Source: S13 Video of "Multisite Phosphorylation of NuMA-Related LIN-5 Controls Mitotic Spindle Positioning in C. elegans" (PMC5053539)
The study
The authors change individual phosphorylated residues of LIN-5 by CRISPR/Cas9 and test what these sites do in spindle positioning, chromosome segregation and the recruitment of the motor dynein in early C. elegans embryos.

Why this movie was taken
It is the LIN-5-depleted comparison for the phosphosite mutants in female meiosis. The embryo carries mcherry::dhc-1 (dynein heavy chain), gfp::tubulin and egfp::lin-5; the mother was injected with dsRNA against egfp to remove eGFP::LIN-5. Only the GFP::tubulin channel is shown, in grey, marking microtubules of the meiotic spindle; the dynein channel and the merge are separate movies. Single panel, wide-field microscopy, 100x lens, unprocessed images, anterior to the left. One frame every 10 s, 33 frames, so about 5 min 20 s; no clock or scale bar in the frames.

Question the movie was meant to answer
How do the shape, orientation and position of the meiotic spindle behave over time when LIN-5 is depleted?

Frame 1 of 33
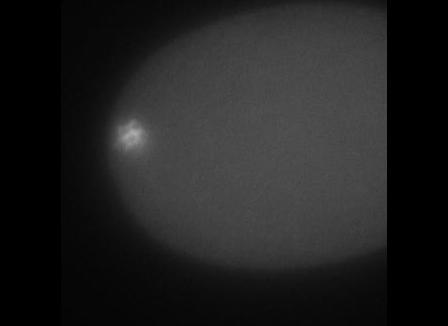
The newly fertilized embryo is finishing female meiosis at its anterior end, with a small spindle held close to the cortex so that each division can discard half its chromosomes into a tiny polar body. Oocytes lack centrosomes, so microtubules assemble around the chromosomes and motors and crosslinkers sort them into two poles. In normal worm embryos, the spindle first lies roughly parallel to the cortex; after APC activation it shortens, and dynein, recruited to the poles with LIN-5 and ASPM-1, turns it perpendicular. Anaphase then sends one chromosome set outward. Depleting LIN-5 tests whether the spindle can still shape itself, rotate and stay at the cortex when dynein lacks this recruiter.

Here the GFP::tubulin microtubules form a compact, roughly isotropic mesh just beneath the anterior cortex, with brighter strands around dimmer pockets that probably hold chromosomes. The spindle has therefore reached the cortex, but I see no clear long axis or pair of focused poles. That could mean poor pole organization without LIN-5, a stage of assembly or shortening, or a spindle viewed end-on. Soluble tubulin fills the rest of the cytoplasm, with no other microtubule array visible. One frame cannot separate meiosis I from II, nor show whether rotation has failed.

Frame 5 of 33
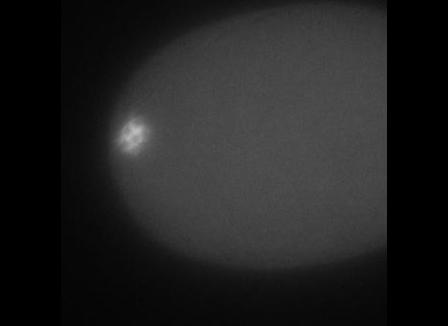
The spindle is adding microtubules: over about 40 s its total GFP::tubulin above the cytoplasm rises by roughly half and its area by about a third, while the cytoplasm keeps the same brightness. As it grows it changes from a rounded mesh into a modest oval lying roughly along the anterior cortex, mostly in the last 10 to 20 s. Polymer is therefore still being built or retained around the chromosomes, as in a young spindle on its way to metaphase, and LIN-5 depletion does not prevent this. The spindle stays beside the cortex, so whatever holds it there still works; in worm oocytes kinesin-1 drives outward movement, apparently indirectly by carrying yolk inward (PMC12475937), before dynein rotates the spindle.

GFP::tubulin strands run between and around several dim pockets, probably chromosomes excluding microtubules, and no gap has opened between two chromosome sets, so this is not an anaphase spindle. Neither end of the oval tapers to a focused pole, which fits the unfocused poles reported after lin-5(RNAi) (PMC8963883). A spindle tipping from an end-on view could also produce the new oval, so its growth is clearer than any change of orientation.

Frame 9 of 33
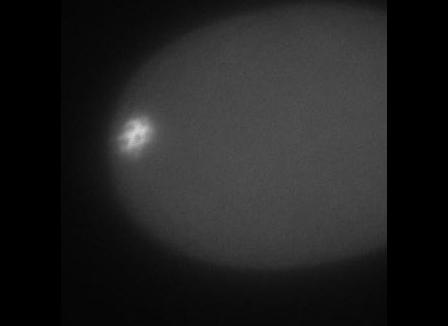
The spindle keeps growing for another 40 s without separating the chromosomes or turning decisively. Total GFP::tubulin rises by more than a third and the body enlarges, mainly along its long dimension. The outline rounds up midway and then becomes a longer, slightly tilted oval again, so short-lived shape changes ride on top of a steady gain in microtubules. The cytoplasm does not brighten and the lattice does not become crisper, so a simple move into focus is a poor explanation. The wild-type embryo of this study also begins with a spindle that gains microtubules, so this growth is not peculiar to LIN-5 depletion.

Bright strands surround a dim pocket on the cytoplasmic side that probably holds a chromosome. The ends remain broad and ragged, which fits weak pole focusing when dynein lacks LIN-5. The spindle stays near the anterior cortex, with at most a slight inward shift. Since it is still growing and has not begun to shorten, the absence of rotation cannot yet be called a failure.

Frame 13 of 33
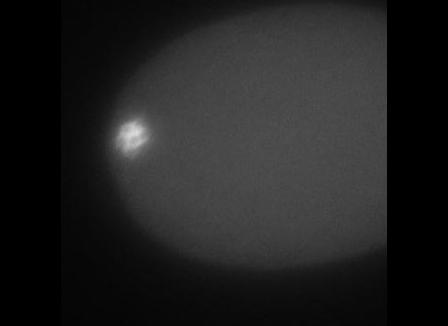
The spindle fills out and becomes rounder without becoming smaller. Over these 40 s its long dimension shortens only slightly while its width increases, leaving the area slightly larger, and total GFP::tubulin rises by a further tenth, more slowly than before. This is a broadening metaphase-type lattice and not the shortening that precedes anaphase. Microtubules probably continue to accumulate beside the chromosomes, splaying sideways because the poles are weakly focused; a tilt of the spindle could also widen the outline.

GFP::tubulin now fills the body more evenly, and the dim pocket on the cytoplasmic side, probably a chromosome, has lost much of its contrast, either because microtubules have packed around it or because it has moved out of focus. The spindle settles slightly closer to the anterior cortex, undoing the small inward shift noted before, so cortical attachment persists despite LIN-5 depletion. No focused poles or chromosome-separating gap has appeared, and with the long axis now less distinct, rotation cannot be judged from the outline.

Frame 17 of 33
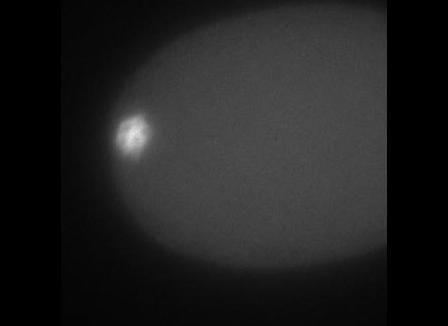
The spindle resumes lengthening in a metaphase-like state: total GFP::tubulin rises by almost a fifth over 40 s and the long dimension grows by about an eighth while the width stays the same. It becomes a blunt oval lying roughly along the anterior cortex with a slight tilt, the largest so far. Microtubules are still being added, now mainly toward the two ends, so the metaphase spindle is near full size and has not committed to anaphase.

Inside, a narrow dim slit flanked by GFP::tubulin bundles is clearest about 10 s before the end, then fills in as the signal becomes smoother and strongest toward the cytoplasmic side. The slit probably marks a chromosome moving within the lattice or through the focal plane; its brief appearance and lack of widening argue against chromosome separation. Both ends stay broad, consistent with weak pole focusing without LIN-5-recruited dynein. The spindle keeps its cortical position and parallel orientation, as expected before shortening, so rotation may simply not be due yet.

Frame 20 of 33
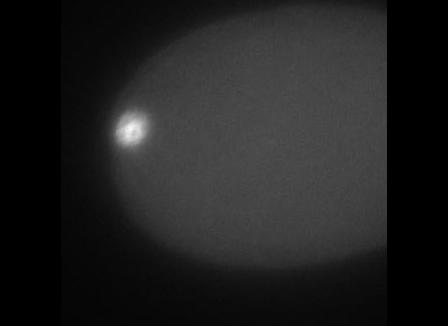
The spindle stops growing and starts to shorten. Over 30 s its longer dimension, roughly along the anterior cortex, shrinks by about a seventh until the blunt oval is nearly round, and GFP::tubulin becomes brighter. Total spindle signal hardly changes, so the same amount of polymer is being packed into a smaller space. The shortening comes mostly from one ragged end drawing in, while the opposite end and the width change little. Earlier roundings left the area steady or were soon reversed; this one loses area as its density rises, as in the shortening that precedes anaphase in normal worm meiosis, where electron tomography finds more, shorter microtubules but nearly constant total polymer (PMC8225387). Shortening can therefore apparently begin despite LIN-5 depletion, although tipping toward an end-on view could contribute.

A small dim pocket persists within the bright centre, probably a chromosome, but no gap divides the microtubules into two sets, so anaphase has not visibly begun. The spindle remains beside the cortex without focused poles. Dynein-driven rotation would normally follow as shortening proceeds, but a nearly round spindle gives no reliable axis for judging it.

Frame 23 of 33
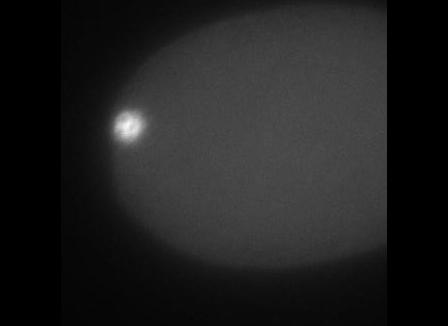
The spindle goes on shortening and begins to lose microtubules. Its GFP::tubulin body stays bright and becomes round, with the dimension along the anterior cortex shrinking a little further while the width holds; density no longer climbs much, and total signal falls by about a tenth. The steady loss of length over a minute makes real shortening without LIN-5 more likely, although a spindle tipped end-on would also look round.

The microtubules also redistribute: the small central pocket fades, and by the end a bright core lies between fainter dim patches on the cortical and cytoplasmic sides. These patches may be chromosomes. In normal worm meiosis, microtubules accumulate between separating chromosomes, so early anaphase is possible, but the patches are too indistinct to show two sets moving apart.

The spindle presses close to the cortex and slips slightly along it, so attachment persists. In the wild-type embryo of this study, dynein caps two opposite poles at about this degree of shortening and the spindle then turns; here no focused pole appears, and the round outline hides any axis.

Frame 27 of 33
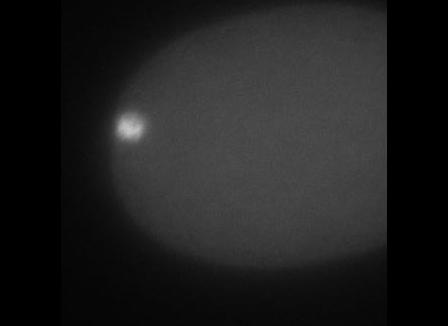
The spindle now loses microtubules steadily while contracting in one direction. Over these 40 s total GFP::tubulin falls by about two fifths, in every frame, and the dimension along the anterior cortex shrinks by about a fifth while the one pointing into the cytoplasm does not change. The body has therefore passed from round to slightly longer perpendicular to the cortex. The cytoplasm keeps its brightness, so general bleaching is not the cause. In normal worm spindles, total polymer drops by about half between early and mid anaphase (PMC8225387), so this dimming could mean that the spindle is entering anaphase, although the chromosomes are unlabelled.

The new long side need not mean rotation. Loss of extent along the cortex alone produces it, as expected if the pole axis still lies parallel to the cortex and is shortening; a turn while the outline was nearly round is not excluded.

Small dim pockets and notches shift within the mesh, but no lasting gap separates two chromosome sets, and the earlier dim patches do not persist. No end is focused. The spindle remains near the cortex, its outer edge drawing back only slightly, so the depletion has not released it into the cytoplasm.

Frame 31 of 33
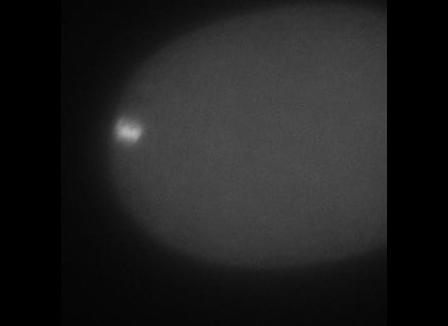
The spindle is turning from a mesh into a compact block with a dense middle, probably in anaphase. Within about 10 to 20 s GFP::tubulin concentrates into a dense band that persists, pointing roughly perpendicular to the anterior cortex, while the flanks, especially one, become dimmer. Over the 40 s total signal falls by more than a third. The body shrinks by a fifth to a quarter along the cortex but by less than a tenth in the other direction, continuing the one-sided contraction already under way.

The band does not by itself show rotation. No turning is visible, and it is best read as the dense middle of an unrotated, shortened spindle seen across its width. Normal mid-anaphase spindles are likewise wider than they are long (PMC8225387), and in the wild-type embryo of this study the short block left after rotation has its longer side parallel to the cortex, the opposite of this one. Failed rotation is also what others find after LIN-5 depletion (PMC8963883). Only the direction of chromosome separation would settle it.

Neither end has a focused pole and no clear gap has opened. The spindle stays at the cortex, slipping slightly along it.

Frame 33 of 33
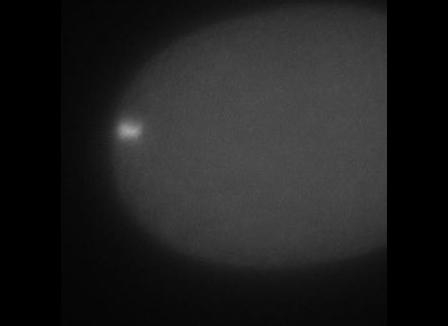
The spindle keeps shrinking and losing microtubules. In these last 20 s total GFP::tubulin falls by another third, dropping in both steps, to about a fifth of its highest value. The body contracts in both directions, somewhat more along the anterior cortex than perpendicular to it, and leaves a small blunt block whose longer side points into the cytoplasm. The dim flanks beside the dense band are drawn in or lost. Together these features fit an anaphase spindle that has lost most of its polymer, although the chromosomes are unlabelled and no gap or elongation shows them separating.

The proportions favour an unrotated spindle. They arose by shrinkage along the cortex with no visible turning, so the "perpendicular" shape is probably the spindle's width exceeding its pole-to-pole length. The wild-type spindle of this study ends similarly small and dim, but with its longer side parallel to the cortex after turning. An end-on tilt here is not excluded. Overall, LIN-5 depletion leaves growth, cortical attachment and apparently shortening intact, while focused poles and rotation never become evident.

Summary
A worm oocyte builds its meiotic spindle without centrosomes: microtubules assemble around chromosomes, and motors and crosslinkers sort them into two poles. In normal embryos the spindle shortens after APC activation, and dynein, recruited to the poles with LIN-5, rotates it perpendicular to the cortex.

Here the GFP::tubulin spindle begins as a small rounded mesh beside the anterior cortex and grows for about 170 s, its total signal rising about 2.7-fold while the cytoplasm stays constant. Its outline fluctuates between round and a blunt oval along the cortex, with dim pockets that probably hold chromosomes. From about 160 to 190 s it shortens along the cortex at nearly constant total signal, so polymer packs more densely. It then loses microtubules steadily, to about a fifth of its maximum by 320 s, while shrinking mainly along the cortex. From about 240 s it is longer toward the cytoplasm than along the cortex, and it ends as a small block with a dense middle. This probably reflects shortening and anaphase of an unrotated spindle, but no chromosome separation or elongation is visible.

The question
The movie answers partly. Position is clear: the spindle stays beside the anterior cortex throughout (frames 1 to 33), with only small shifts. Shape is clear: a growing, broad-ended lattice (frames 1 to 18) shortens (frames 17 to 23), then fades into a small block (frames 24 to 33), never showing focused poles. Orientation is inferred. No turning is visible, and the final shape arises through shrinkage along the cortex, which favours failed rotation, as reported by others for lin-5(RNAi) (PMC8963883). The wild-type movies support this: dynein caps two poles lying along the cortex, the caps turn to perpendicular in about 40 s, and the final block lies with its longer side parallel to the cortex, opposite to the one here. The companion dynein movie of the depleted embryo shows no such caps. However, the nearly round stage (frames 20 to 25) could hide a turn, chromosomes are unlabelled, and one embryo without a measured depletion cannot establish LIN-5's role.

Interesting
1. Spindle polymer rises, levels off as the spindle shortens, then falls about fivefold. The wild-type spindle follows a similar course, so these changes in microtubule mass probably do not need LIN-5. I am confident in the sequence, less in its staging. Summed z-stacks with a chromosome marker and APC inhibition would place it relative to anaphase onset.

2. The late spindle is wider than it is long if its poles lie along the cortex. Normal mid-anaphase spindles also have such proportions (PMC8225387), so its apparent perpendicular axis is probably misleading. Confidence is moderate. Three-dimensional imaging of ASPM-1 and histone would reveal the axis.

3. In the companion movie, dynein spreads diffusely over the spindle despite LIN-5 depletion and disappears between about 190 and 260 s, as polymer is lost, without gathering at poles. LIN-5 may be needed less for dynein to reach the spindle than to concentrate at poles in anaphase. Residual LIN-5 is possible. Acute LIN-5 degradation with a kinetochore marker would show where this dynein sits.

